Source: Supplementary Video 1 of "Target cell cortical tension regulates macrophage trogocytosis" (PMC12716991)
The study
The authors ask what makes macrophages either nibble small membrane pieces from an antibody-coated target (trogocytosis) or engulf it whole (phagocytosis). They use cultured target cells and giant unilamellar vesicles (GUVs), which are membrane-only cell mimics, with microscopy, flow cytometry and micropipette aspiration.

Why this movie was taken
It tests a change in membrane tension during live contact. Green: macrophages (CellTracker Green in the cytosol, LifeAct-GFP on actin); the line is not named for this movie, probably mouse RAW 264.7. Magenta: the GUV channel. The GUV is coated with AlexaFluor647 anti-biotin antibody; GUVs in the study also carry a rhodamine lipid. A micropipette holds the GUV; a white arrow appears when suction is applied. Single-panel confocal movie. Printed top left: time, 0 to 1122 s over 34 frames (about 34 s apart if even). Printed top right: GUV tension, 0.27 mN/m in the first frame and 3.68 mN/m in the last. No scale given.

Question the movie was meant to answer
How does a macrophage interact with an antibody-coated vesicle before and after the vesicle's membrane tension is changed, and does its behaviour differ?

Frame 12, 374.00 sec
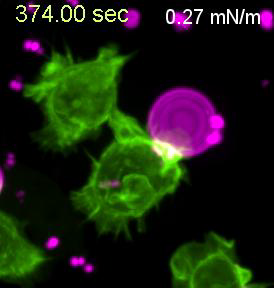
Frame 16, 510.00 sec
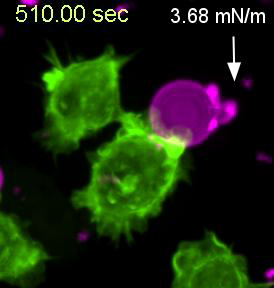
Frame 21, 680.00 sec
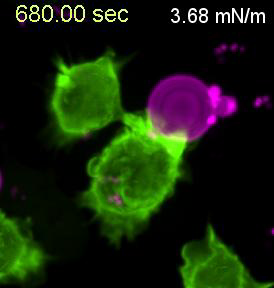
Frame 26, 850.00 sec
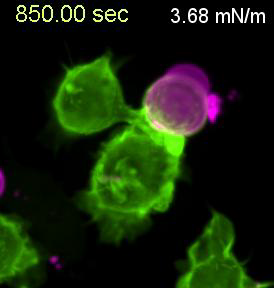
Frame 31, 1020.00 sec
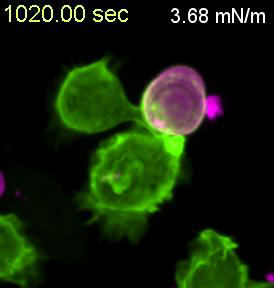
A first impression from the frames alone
The engulfing cup may be built mainly by the upper macrophage, so the switch may be between cells and not within one cell. Frames: the nibbling-like lobes (272-476 s) sit in the lower macrophage's stalk. The cup that later covers the GUV grows from the flank band first seen at 510 s, next to the upper macrophage's sheet. The lower cell's wedge keeps a nearly straight, non-advancing edge through 782 s. From about 850 s it looks like a separate plug beneath the sleeve, while the upper cell's arm tapers smoothly into the brightest side of the sleeve. Inference: one macrophage gripped and budded the GUV while a second engulfed it. Tension would then not have switched a single cell's behaviour, or may have let a newcomer engulf. Projection and identical labels leave ownership unresolved.

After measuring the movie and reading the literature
A second macrophage may have done the engulfing
In one movie, presented as one macrophage switching from nibbling to swallowing a tensed vesicle, a second macrophage is already at the contact and may supply much of the swallowing cup, so the switch cannot be assigned to a single cell from this movie.

Said first: the tests that would settle this (tracing the sleeve in raw z-stacks, differently coloured macrophages, repeats with one cell in reach) cannot be run here, and the transfer test that could be run did not support the claim. The finding rests on 1 vesicle in 1 movie, and 0 of 3 other movies repeat it.

The movie is the paper's example of one macrophage changing its mind: nibble a slack vesicle, then swallow it once tensed. What is seen is a two-macrophage encounter. The lower cell has the larger contact, but a thread from the upper one reaches the contact by frames 4-7 and a sheet by frames 8-15, before suction. The paper's own slice at 0.27 mN/m shows that arm at the contact. The upper cell is not a newcomer.

After suction a band lies on the flank beside that sheet, and from frame 22 a front climbs the flank, reaching the top by frame 28. The upper arm becomes a smooth taper into the sleeve's bright side. Over frames 21-34 the upper body loses 32% of its green signal, the lower 10% (none in a fixed box), and a control cell gains 3%.

Against this, another front starts beside the lower wedge at about the same time. Wedge and sleeve are not resolved apart. The upper cell had already lost 22% by watershed before suction, the lower cell also anticorrelates with the sleeve, and frame-to-frame changes do not covary as transfer predicts. The published final slice separates the sleeve from both bodies, so the joins lie in other planes; the cartoon's single continuous cell is not visible there.

Tension needs care too. The tongue leaves the pipette between frames 24 and 25, with rim coverage 0.43 then and 0.75 at the end, so most added coverage follows release. The cartoon does draw the pipette detached.

In Video 2 a second cell also meets the vesicle when suction begins, and neither engulfs it. Video 3 has one cell but tests release. The 27-vesicle measurements (Fig. 3c) are not challenged by this.

Two macrophages contesting a soft target is known (PMC8585483). What remains is narrow: this example has two candidate engulfers, and Fig. 3e's overlap curve sums them. Upper cell as main builder 55%, shared 28%, lower alone 17%; tension as cause is untested here.

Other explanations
1. Sleeve shared by both cells, about 28%. For: fronts on both sides (285-315 deg, frames 21-25; 120-165 deg, frames 22-25) and the strand beside the wedge. Against: the lower body in the fixed box does not shrink, a weak test. 2. Lower cell alone, as the paper's cartoon implies, about 17%. For: first and larger contact, no resolved gap between wedge and sleeve, late uncovered magenta dome lies roughly opposite the wedge side. Against: smooth upper arm entering the sleeve; the in-plane continuity drawn in the Fig. 3d cartoon is not seen in the micrograph. 3. Upper-cell signal loss is ruffle retraction or rounding rather than transfer: likely explains part, since 22% was lost by watershed before suction. Bleaching is unlikely to explain it, as the control cell ended +3%. 4. Suction or manipulation pushed the GUV against the upper sheet: the centre moved about 6 px between frames 15 and 16, as the flank band appeared; plausible and untested, and compatible with any ownership.

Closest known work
Nearest: PMC8585483 (opened by passages; Vorselen et al. 2021). Same: two macrophages engaging one soft IgG-coated target, dumbbell squeezing, partial-eating attempts and sudden popping, proposed to resolve phagocytic conflicts; it cites Swanson 1999 (not opened) for two macrophages squeezing one red cell. Different: hydrogel, no tension step, no hand-over from nibbler to engulfer. What is left as new: only that this tension-switch example has two candidate engulfers. PMC11838726 (opened by passages): preprint of the source with the same single-macrophage wording. PMC12869388 (opened by passages): simulation of biting versus engulfment; search words for competing cells gave no relevant passage. PMC7262594, PMC4622648 and PMC13117700: search openings only, not opened.

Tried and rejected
The -0.93 correlation was dropped as proof of transfer: lower/sleeve is -0.80, and first differences are +0.38 (upper), +0.14 (lower), +0.50 (control); display images do not conserve signal. A plug-to-sleeve gap test failed because of saturation. Cup geometry was not decisive: lowest final coverage lies near 345-30 deg, roughly opposite the upper arm, but the late magenta dome lies at upper right, roughly opposite the wedge side. The watershed gives the arm to the lower cell in several frames, so its totals are contaminated. 'Newcomer after suction' is rejected. The rightmost-magenta-pixel measure was dropped because free debris enters it.

